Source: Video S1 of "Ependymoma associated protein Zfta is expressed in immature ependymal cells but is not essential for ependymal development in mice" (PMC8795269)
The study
The authors examine where and when Zfta is expressed, what may switch it on, and whether ependymal (E1) cells, the multiciliated cells lining the brain ventricles, are changed in Zfta tm1/tm1 knock-in mice, in which part of the gene is replaced with lacZ.

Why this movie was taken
It is the control half of a control/mutant pair of ciliary beating recordings. A freshly isolated wholemount of the lateral wall of the lateral ventricle, from a control mouse (wild type or Zfta tm1/+; which one is not stated for this movie) at P31–35, was stained live with FITC-labelled anti-CD24 antibody, which marks the motile cilia of E1 cells, and viewed en face. Single panel, greyscale: brighter means more CD24 label. Water immersion objective, room temperature, 10 ms exposure, recorded at 100 frames per second; shown in 1/10 slow motion. No clock or scale bar is visible in the first and last frames.

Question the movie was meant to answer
How do the labelled cilia of control E1 cells move, and how often do they beat, for comparison with Zfta tm1/tm1 cells?

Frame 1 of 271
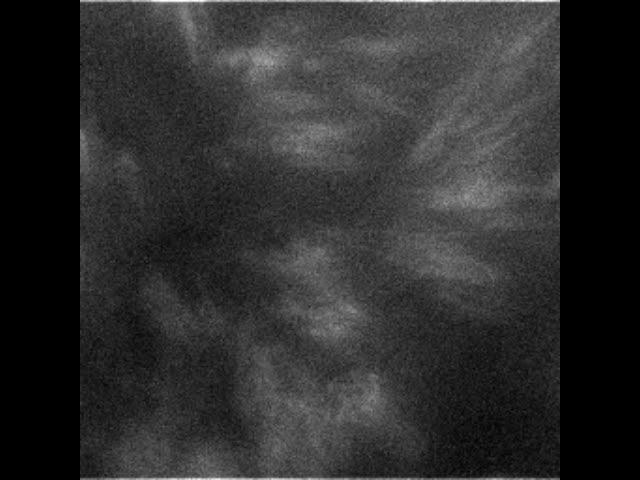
Multiciliated E1 ependymal cells line the lateral ventricle, and here we look down on their apical surfaces. Each E1 cell normally carries a tuft of dozens of motile cilia. Axonemal dyneins use ATP to slide the microtubule doublets, bending each cilium through a power stroke and a recovery stroke. Because basal bodies are aligned within and between cells, the tufts normally push cerebrospinal fluid in a shared direction. Anti-CD24 labels the ciliary membrane, so it reports where the cilia are, not the motors that move them. This recording sets the control stroke and beat rate against which Zfta tm1/tm1 cells will be judged; room temperature probably slows the rate below that in the living brain.

At this instant the cilia form separate, hazy CD24-positive patches, probably individual tufts or parts of them, with weakly labelled surface between. One group is splayed into long, nearly parallel streaks, as expected for cilia extended side by side; other tufts are compact and rounded, perhaps bent, seen more end-on, or at another phase of the beat. Tufts lying at different depths could also explain the difference, and movement during the 10 ms exposure may add to the haze. One frame cannot establish beating, its direction or synchrony.

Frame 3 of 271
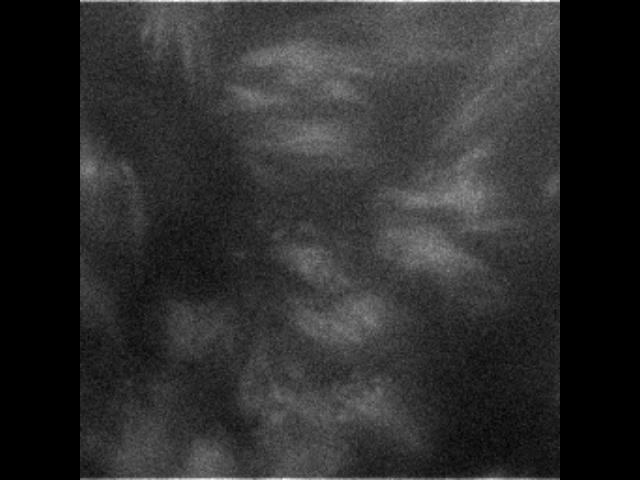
The E1 cells' cilia are actively bending: within about 20 ms, if each movie frame is one camera frame, the CD24-labelled tufts change shape while staying in roughly the same neighbourhoods. That fits shafts swinging from anchored basal bodies. The long parallel cilia fade and their near ends draw back, while the neighbouring tuft sharpens and reaches toward the middle of the field. Elsewhere, a narrow bundle opens into several separate streaks and a central tuft gathers into a crescent.

Some tufts shift in opposite directions, so drift of the whole tissue cannot explain this; the cilia are probably at different beat phases, although tufts facing different ways would look similar. CD24 signal that brightens or fades here most likely reports cilia swinging through the focal plane, not label gained or lost. Dynein-driven sliding is the likely engine. No tuft has yet returned to its starting shape, so neither beat rate nor power-stroke direction can be read.

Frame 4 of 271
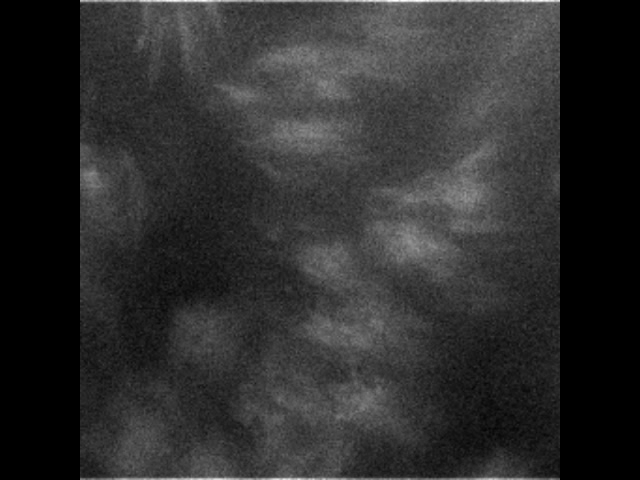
The E1 cilia keep swinging through their strokes, and about 10 ms, if each movie frame is one camera frame, is enough to reshape a tuft without completing a beat. The central tuft loses its crescent shape, its CD24 signal spreading into a flatter, hazier patch as the raised arm fades. The elongated tuft beside it becomes compact and rounded, as expected if its shafts are tilting toward the viewer or bunching in recovery, although leaving the focal plane would look similar.

The larger neighbouring tuft shifts toward this rounded one, which itself moves slightly the opposite way, strengthening the case against whole-tissue drift. The long parallel cilia fade further, continuing the change seen earlier. That continuity suggests one stroke phase spans several frames, which fits dynein-driven bending rather than random jitter. Different tufts still appear to be at different phases, but which sweep is the power stroke remains unclear.

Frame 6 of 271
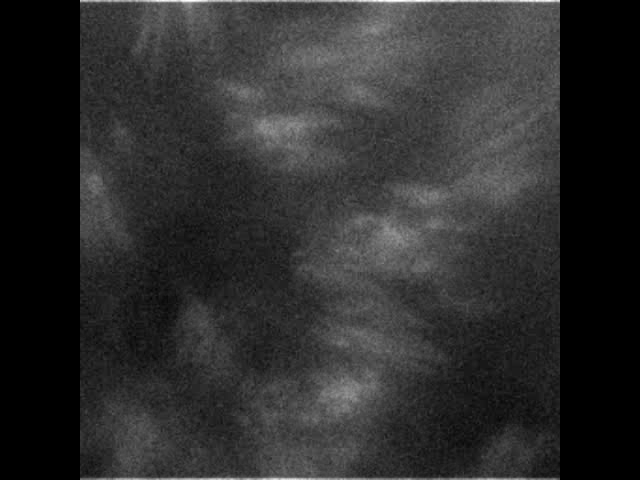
The E1 cilia move on to another part of their strokes within about 20 ms, and several tufts open from compact patches into visible shafts. The rounded tuft of the last note loses its outline within one frame and spreads into slanting streaks that overlap its larger neighbour, so the compact form was a passing posture. The tuft just below fans into long, nearly parallel streaks over both frames, as expected if its cilia are extending side by side, although shafts swinging into the focal plane would look similar.

Another tuft's raised arm sweeps outward and flattens into a broad fan, separating from a small patch that stays near its old place. Neighbouring CD24 patches again shift in opposite directions. Such steady, directional changes fit dynein-driven bending, while the overlap probably reflects cilia long enough to reach over adjacent tufts. No full cycle is yet clear, so beat rate and power-stroke direction remain open.

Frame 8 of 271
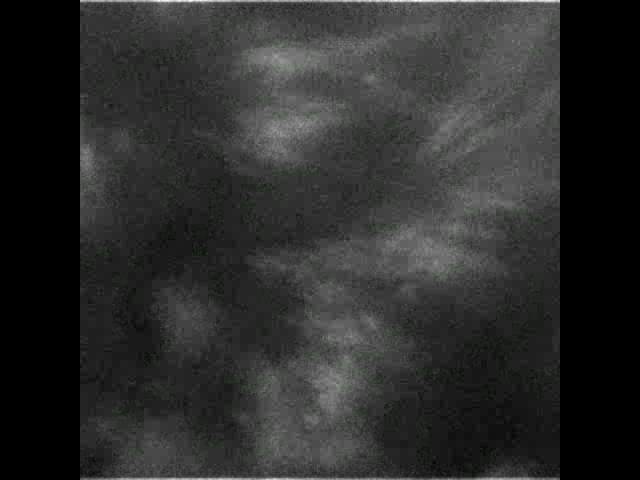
The E1 cilia reverse or change posture in several tufts. Below the central tuft, the fan of parallel shafts that opened earlier holds for about one frame, then closes into a short, compact patch, as expected if its cilia bend back or tilt toward the viewer. The central tuft meanwhile sweeps sideways, trailing a long, faint arm, and the tuft beneath the fan stretches across its old axis. At the far side of the central tuft, hazy CD24 signal resolves into parallel shafts, probably cilia swinging into focus.

The motion looks uneven: little changes in the first step and most in the second. Tufts at different phases all jump together, and the second step is about twice the size of those before it, as if one camera frame were missing. About 30 ms has then passed, not 20, and the sudden closing is no sign of a rapid power stroke. The fan has opened and closed, but has not yet opened again, so beat rate stays unmeasured.

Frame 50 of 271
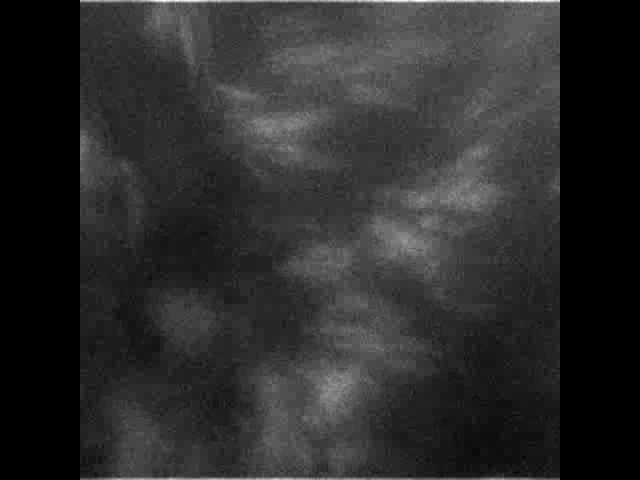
The E1 cilia are beating steadily: the same tufts keep their places and brightness, so the difference from the previous frame is mainly beat phase. A cycle can now be read. The tuft below the centre fans into parallel shafts, closes into a rounded patch, then opens again after about 6 frames. Since the last note, every third step has moved all tufts only about half as far as the other two, as if two of every five 10 ms camera frames were left out. On that reading a beat lasts about 100 ms (roughly 10 Hz), and 0.7 s has passed.

The tuft beneath it beats more slowly, about every 7 frames (8.4 Hz). It now gathers about a fifth of a beat after this one fans, but around frame 20 it gathered about half a beat later, so it has slipped by almost a whole beat over the interval. The two therefore keep their own rates, and any fluid coupling between them is too weak to lock them. Repeated return to similar postures fits anchored basal bodies and regular switching of dynein activity along each axoneme. The power-stroke direction is still unclear from this view.

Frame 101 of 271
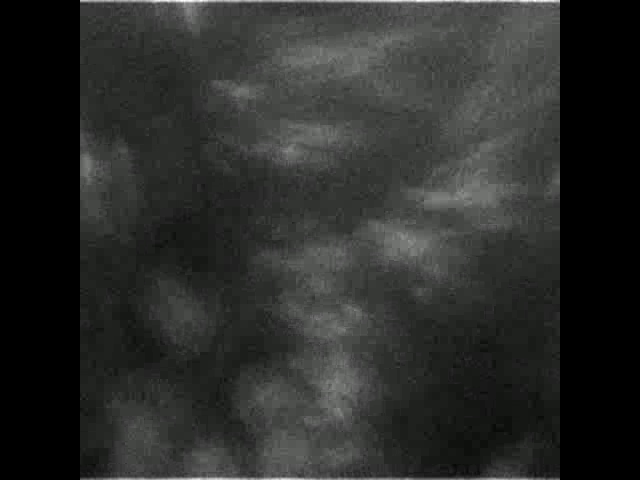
The E1 cilia keep a steady beat, with no sign of tiring: about 0.85 s later, allowing for the missing camera frames, the tufts occupy the same places with similar CD24 signal. The tissue has therefore neither drifted nor visibly lost label. The tuft below the centre was fanned and is now closing, a difference of beat phase. It returns to a similar posture about every 6 frames, supporting the rate near 10 Hz and implying about eight beats since the last note.

The tuft beneath completes only about seven beats in the same time. Around frame 60 it gathers half a beat after its neighbour fans, around frame 80 the two fan and gather almost together, and now it lags by about a third of a beat. The slip seen earlier therefore continues through a full cycle, so fluid coupling is not holding these neighbours in step.

The upper tuft seems to linger closed, open quickly, then close more gradually. Steps of unequal length can create such an asymmetry, so fast opening cannot be called the power stroke.

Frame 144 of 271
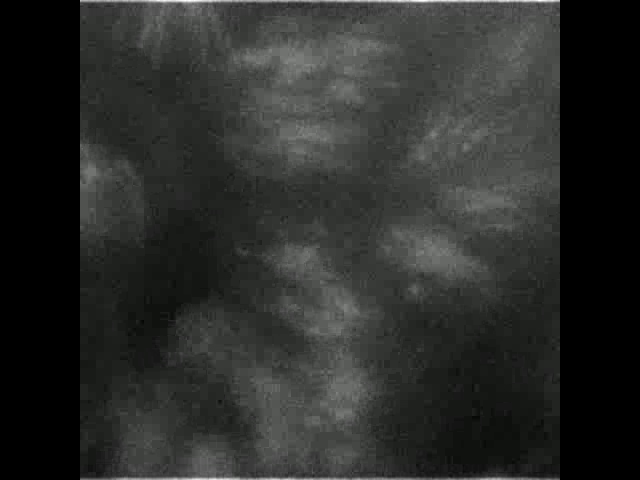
The E1 cilia keep beating in place: over about 0.7 s, allowing for the missing camera frames, or roughly seven beats, the tufts hold their positions and CD24 signal. The different posture now is therefore one of beat phase. After six frames most tufts nearly match their earlier shapes, but the shafts at the upper edge lag slightly. They beat a little more slowly, at about 9.1 Hz, against 9.8 Hz for the tuft below the centre and 9.4 Hz for the central tuft, so E1 tufts a short distance apart have close but distinct rates.

The tuft below the centre opens from a curved, compact form into parallel shafts, then draws back over about three frames. The tuft beneath it gathers about a third of a beat after this one opens. That matches the last note only because it has again lost one whole beat to its neighbour, the two having fanned and gathered almost together near frame 122. Neither locking by fluid coupling nor matched intrinsic rates fits that slip. One step barely changes any tuft because it spans less time than the others, so the apparent fast opening may be a sampling effect. The power stroke remains unassigned.

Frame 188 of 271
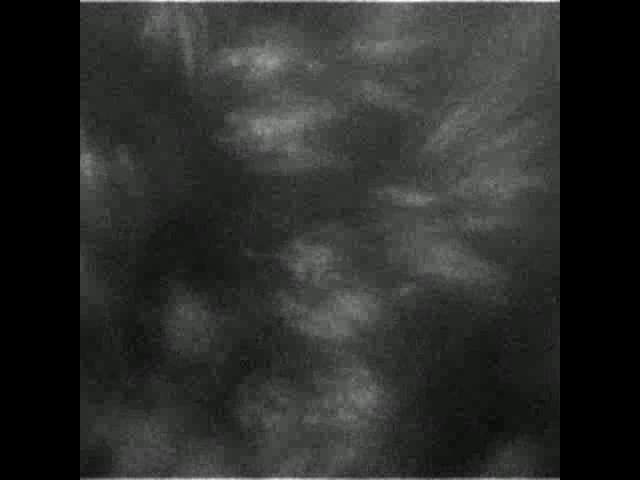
The E1 cilia sustain the same beat about seven cycles later (roughly 0.73 s, allowing for the missing camera frames), with tufts in their old places and CD24 signal about as strong. Their basal anchorage and dynein-driven rhythm therefore appear stable. The tuft below the centre opens from a crescent into parallel shafts and returns to a closely similar crescent after about 6 frames, again giving 9 to 10 Hz. The tuft beneath it gathers a little over a quarter of a beat after this one fans, close to its offset in the last note. In between, near frame 166, it gathered slightly before its neighbour fanned, so it has fallen behind by another whole beat.

Here the tuft below the centre opens and closes in about two steps each, which weakens the earlier fast-opening, slower-closing pattern. Tufts at different phases also nearly pause together between these movements. Cilia beating at different rates should not share a pause, so it reflects the short third step of the recording rather than a pause in dynein activity. The power stroke still cannot be assigned.

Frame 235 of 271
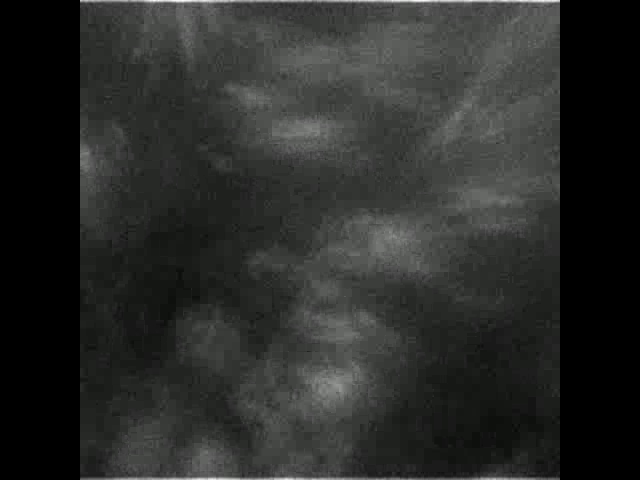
The E1 cilia continue their stable beat: about 0.8 s later, allowing for the missing camera frames, or seven to eight cycles, the tufts keep their places and similar CD24 signal. Their present posture therefore reflects beat phase. Most tufts nearly regain their shapes after six frames, and the crescent below the centre matches one seen 43 frames earlier. Seven cycles over that span, about 0.7 s, give 9.8 Hz, consistent with the earlier rate.

That tuft opens from its crescent into parallel shafts within one to two steps, then gathers over about three or four. The fast-opening, slower-closing appearance thus returns, but unequal steps exaggerate it and still prevent assigning the power stroke.

The tuft beneath stays broad while this one opens and gathers as its fan draws back, about two-fifths of a beat later. Near frame 212 it gathered almost as its neighbour fanned, so its slower rhythm keeps sliding past its neighbour's. Each seems to follow its own intrinsic rate, and any fluid coupling between them is weak.

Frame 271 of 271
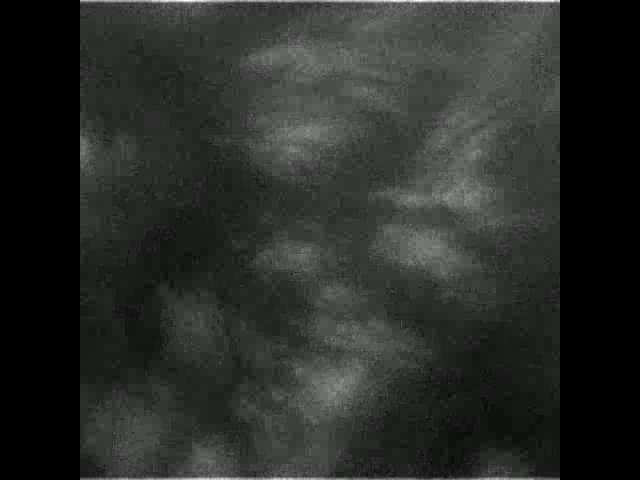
The E1 cilia are still beating at the same rate at the end of the recording, about 0.6 s and nearly six cycles later, allowing for the missing camera frames. Most tufts regain their shapes after six frames, and the posture in the last note recurs 31 frames later. Five cycles over that span, about 0.5 s, give 9.7 Hz. Stable tuft positions and CD24 signal over about 4.5 s suggest intact anchorage and sustained dynein activity.

The tuft below the centre again fans within one step and gathers over about three, but the near-pause shared by all tufts just before the fan is a short step in the recording, so I cannot call opening the power stroke. The tuft beneath condenses in that same step; one beat earlier it stayed compact while the fan closed, then spread. It now gathers about a quarter of a beat after its neighbour fans, against two-fifths in the last note, because it has completed five beats to its neighbour's six. Any effect of Zfta loss requires the mutant recording.

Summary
E1 cells beat tufts of anchored motile cilia, which normally drive cerebrospinal fluid along the ventricle. Known axonemal mechanics explain this: dyneins slide microtubule doublets, producing repeated bends. Anti-CD24 shows the cilia, not motor activity or flow.

The first seven frames fit consecutive 10 ms camera frames. After that, all tufts move in two large steps and one half-sized step, repeating, as if two of every five camera frames were left out. The mutant recording has the same pattern, so it comes from the recording or its export, not the cilia. Times here allow for it; the whole movie then spans about 4.5 s.

Tufts changed shape within 10–20 ms (frames 1–6), fanning into near-parallel shafts and gathering into crescents or compact patches. They kept their places, rates and beat amplitude without visible fatigue.

The tuft below the centre beats about every 6.1 movie frames (9.8 Hz, 44 beats) and the one beneath it about every 7.1 (8.4 Hz, 38 beats). They drift in phase, realigning about every 45 frames (0.74 s). Fluid coupling did not lock this pair.

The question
The movie answers this partly. Control cilia beat continuously and rhythmically in place, alternating between fanned and gathered postures (fanned in frames 6, 50 and 271; crescent in frame 188). Tufts across the field beat at about 8.4–10.4 Hz, most near 9.4–9.8 Hz. Counting every movie frame as 10 ms would instead give 14–17 Hz. The lower range is close to the 11.4 Hz reported for mouse lateral-ventricle cilia at room temperature [PMC2791093]. On the same timing, the one mutant field has its main rates at about 9.8 and 10.7 Hz, so this pair shows no obvious slowing. One field from each genotype cannot show population variation or establish a Zfta effect. Six or seven uneven samples per beat and the en face view leave stroke path, power-stroke direction and fluid flow unresolved.

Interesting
1. Adjacent tufts differ in rate by about 1.4 Hz and slip in phase. This could mean weak coupling between cells, or between groups on one cell. I am confident of the difference, since uneven frames affect both alike and it persists throughout, but not of cell identity. Test: label cell borders, map frequency per cell, and raise fluid viscosity to see whether tufts entrain.

2. The tuft below the centre often seems to open within one or two frames but close over three or four. Averaged over all beats with corrected times, its main opening takes about 22% of a beat and its closing about 28%, so the stroke seen from above is nearly symmetrical. Opening could still be the power stroke, but confidence is low. Test: record at 500 frames per second or faster while tracking beads.

3. Fanned shafts point along different axes: those beside the central tuft lie diagonally, while those below it run nearly crosswise (frames 1 and 6). This could reflect local differences in ciliary polarity, though tilt, depth or beat phase could mimic it. Confidence is low to moderate. Test: stain basal bodies and basal feet after imaging, and compare their orientation with bead flow.

